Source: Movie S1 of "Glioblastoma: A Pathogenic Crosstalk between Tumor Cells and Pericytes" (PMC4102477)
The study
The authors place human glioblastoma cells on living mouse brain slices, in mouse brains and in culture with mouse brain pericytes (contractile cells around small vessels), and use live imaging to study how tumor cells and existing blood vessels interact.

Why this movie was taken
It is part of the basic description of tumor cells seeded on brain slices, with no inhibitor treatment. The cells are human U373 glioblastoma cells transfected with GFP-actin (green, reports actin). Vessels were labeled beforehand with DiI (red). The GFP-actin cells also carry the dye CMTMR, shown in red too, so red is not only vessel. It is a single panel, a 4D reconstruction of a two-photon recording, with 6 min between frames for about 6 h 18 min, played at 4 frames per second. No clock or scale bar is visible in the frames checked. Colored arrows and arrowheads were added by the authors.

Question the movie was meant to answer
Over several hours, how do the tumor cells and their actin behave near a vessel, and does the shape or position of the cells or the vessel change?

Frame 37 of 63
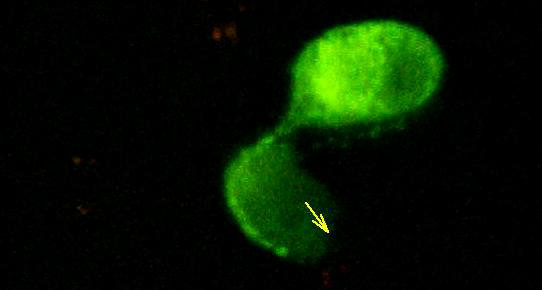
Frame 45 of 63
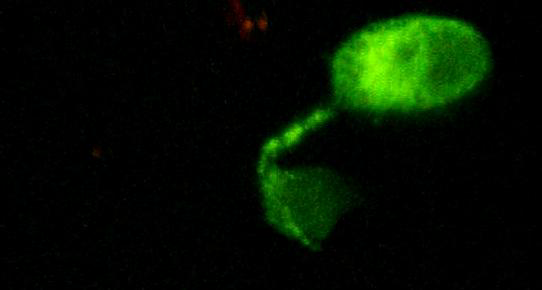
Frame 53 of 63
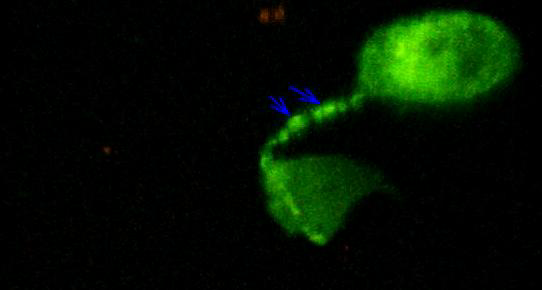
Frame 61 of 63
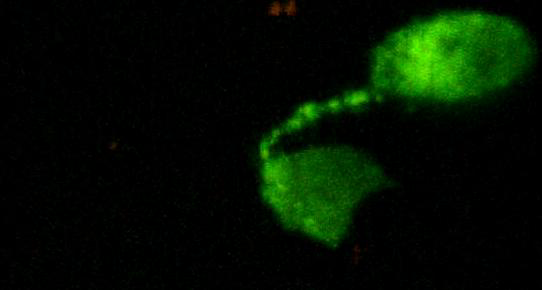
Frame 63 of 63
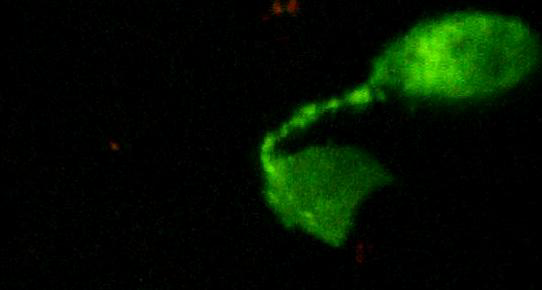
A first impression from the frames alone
Actin beads merge, separate and travel toward the body, and a thinned link refills. Thick beads become a string, gather into two clusters with a faint link, and smaller beads then partly refill the link. One cluster reaches the body margin, and in the last frame the margin meets it as a cone. Passive stretching should not gather beads or refill a thinned stretch. Myosin-driven transport of actin packets, cytoplasmic boluses or membrane pearling under tension are candidates. If the beads carry material, the tether would be a conduit returning actin or cytoplasm from fan to body.

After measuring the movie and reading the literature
Actin beads flow along a tumor-cell bridge
In the one beaded bridge this movie shows between two tumor-cell parts, actin clumps first move toward one cell body faster than stretching explains, then hold, partly turn back and brighten a thin stretch; the movie's own legend already names this reverse flow of actin beads.

Nothing here tells us the cause. The tether carries only GFP-actin; no membrane, soluble or myosin marker and no inhibitor was used on it, and the other movies opened (0 of 3) show no comparable tether. The claim covers one tether in one movie.

Late in this movie a thin beaded strand joins the cell body to a fan. The authors read these as two cooperating tumor cells joined by a cytoplasmic bridge. I traced the strand and measured from the bend beside the fan.

What is seen: from frame 47 to 53 the gap between two bead groups moves toward the body at 1.32 px/min, where uniform stretch predicts 0.23, and comes closer to the body margin, from 45 to 20 px. Six of eight anchor settings agree (0.98-1.40); the two closest to the bend were unusable. In simulated uniform stretch, 0 of 300 runs reached 1.2 px/min, and a simulated moving gap was recovered. So uniform passive stretch is not enough for this half hour.

What goes against the first reader's wording: in frames 55-60 the second gap keeps nearly constant fractional position, as stretch predicts. After frame 60 the proximal cluster backs away from the body, 14 to 31-36 px, so over frames 54-63 it moves less than stretch predicts. 'Toward the body' fits only the first part; overall motion is two-way. The faint link does brighten, from 1.56 (frame 57 alone) or about 3.5 (frames 55-56) to about 7 of body units.

The conduit idea was tested and came out against. Between frames 44 and 63 fan signal doubles (366k to 730k), body signal falls (1,923k to 1,318k), and total stays near 2,300k. Any net shift is from body to fan. Rendered pixels are not a mass measurement, so this only removes support for return flow.

The most economical reading is two-way movement of actin-rich varicosities. Pearling under tension, travelling actin assembly and uneven stretch remain possible. Beads coincide with cytoplasmic varicosities elsewhere in the paper, but not shown here.

It is not new. The legend of this movie marks a 'cytoplasmic bridge with reverse flow of actin beads', and the text says beads move bidirectionally. Figures 1-4, S1, S3 and S8 do not show these late frames or plot the motion. What is left is a measurement of one strand. Related motions are known in dendrites and glioblastoma nanotubes.

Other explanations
Membrane pearling under tension, pearls drifting and merging (about 22%): fits beads on a stretched tether and clustering; needs a tension or pressure difference for drift. Not excluded: no membrane marker. It can coexist with the best explanation.
Travelling actin assembly without bulk transport (about 13%): dendritic actin blobs move both ways and split, about 1 um/min (PMC6168249), roughly five times faster than here. Rising tether signal (102k to 168k) fits assembly, but also inflow. Not excluded.
Non-uniform passive stretch or slack taken up near the bend (about 7%): uniform stretch fails for frames 47-53 (0 of 300 simulations) but fits the second gap in 55-60. A stretch confined to the bend side could carry the gap outward, but the gap also came 25 px closer to the body, requiring shortening on that side or entry of tether into the body.
View or projection artefact (about 3%): bend x steady to a few px, frames continuous; rendering rotation or depth was not measured.

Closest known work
Nearest: PMC4102477 (source, passages opened): same tether, reverse flow and bidirectional beads reported. Left as new: only numbers for one tether (speed against stretch, hold, reversal, refill).
PMC6168249 (passages opened): dendritic actin blobs, 1-6 um, two-way, splitting, stalling, cofilin dependent; neurons and faster.
PMC10931022 (passages opened): glioblastoma nanotubes formed as cells separate, rare moving cargo bulges; membrane label, not actin beads.
PMC11706780 (passages opened): axon pearls set by membrane mechanics, connectors widen with blebbistatin; about ten-fold smaller.
PMC7018976 (opening of abstract only): model of beaded nanotubes. PMC6334941 (opening of abstract only): theory of bodies moving in tethers.

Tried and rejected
A check script failed where drawn arrows cut the mask (fixed). First bend rule jumped at frames 47-48, replaced. 2 of 8 anchor settings unusable. Lag-1 cross-correlation gave mixed signs (distal -16, -9 px at 52-54; proximal -11 px at 45-46), so per-bead speeds were dropped as aliased. Upper red specks unusable for registration. Fan-to-body return tested with integrated signal: against. Searches for pearling and bridge reverse flow gave no closer case.

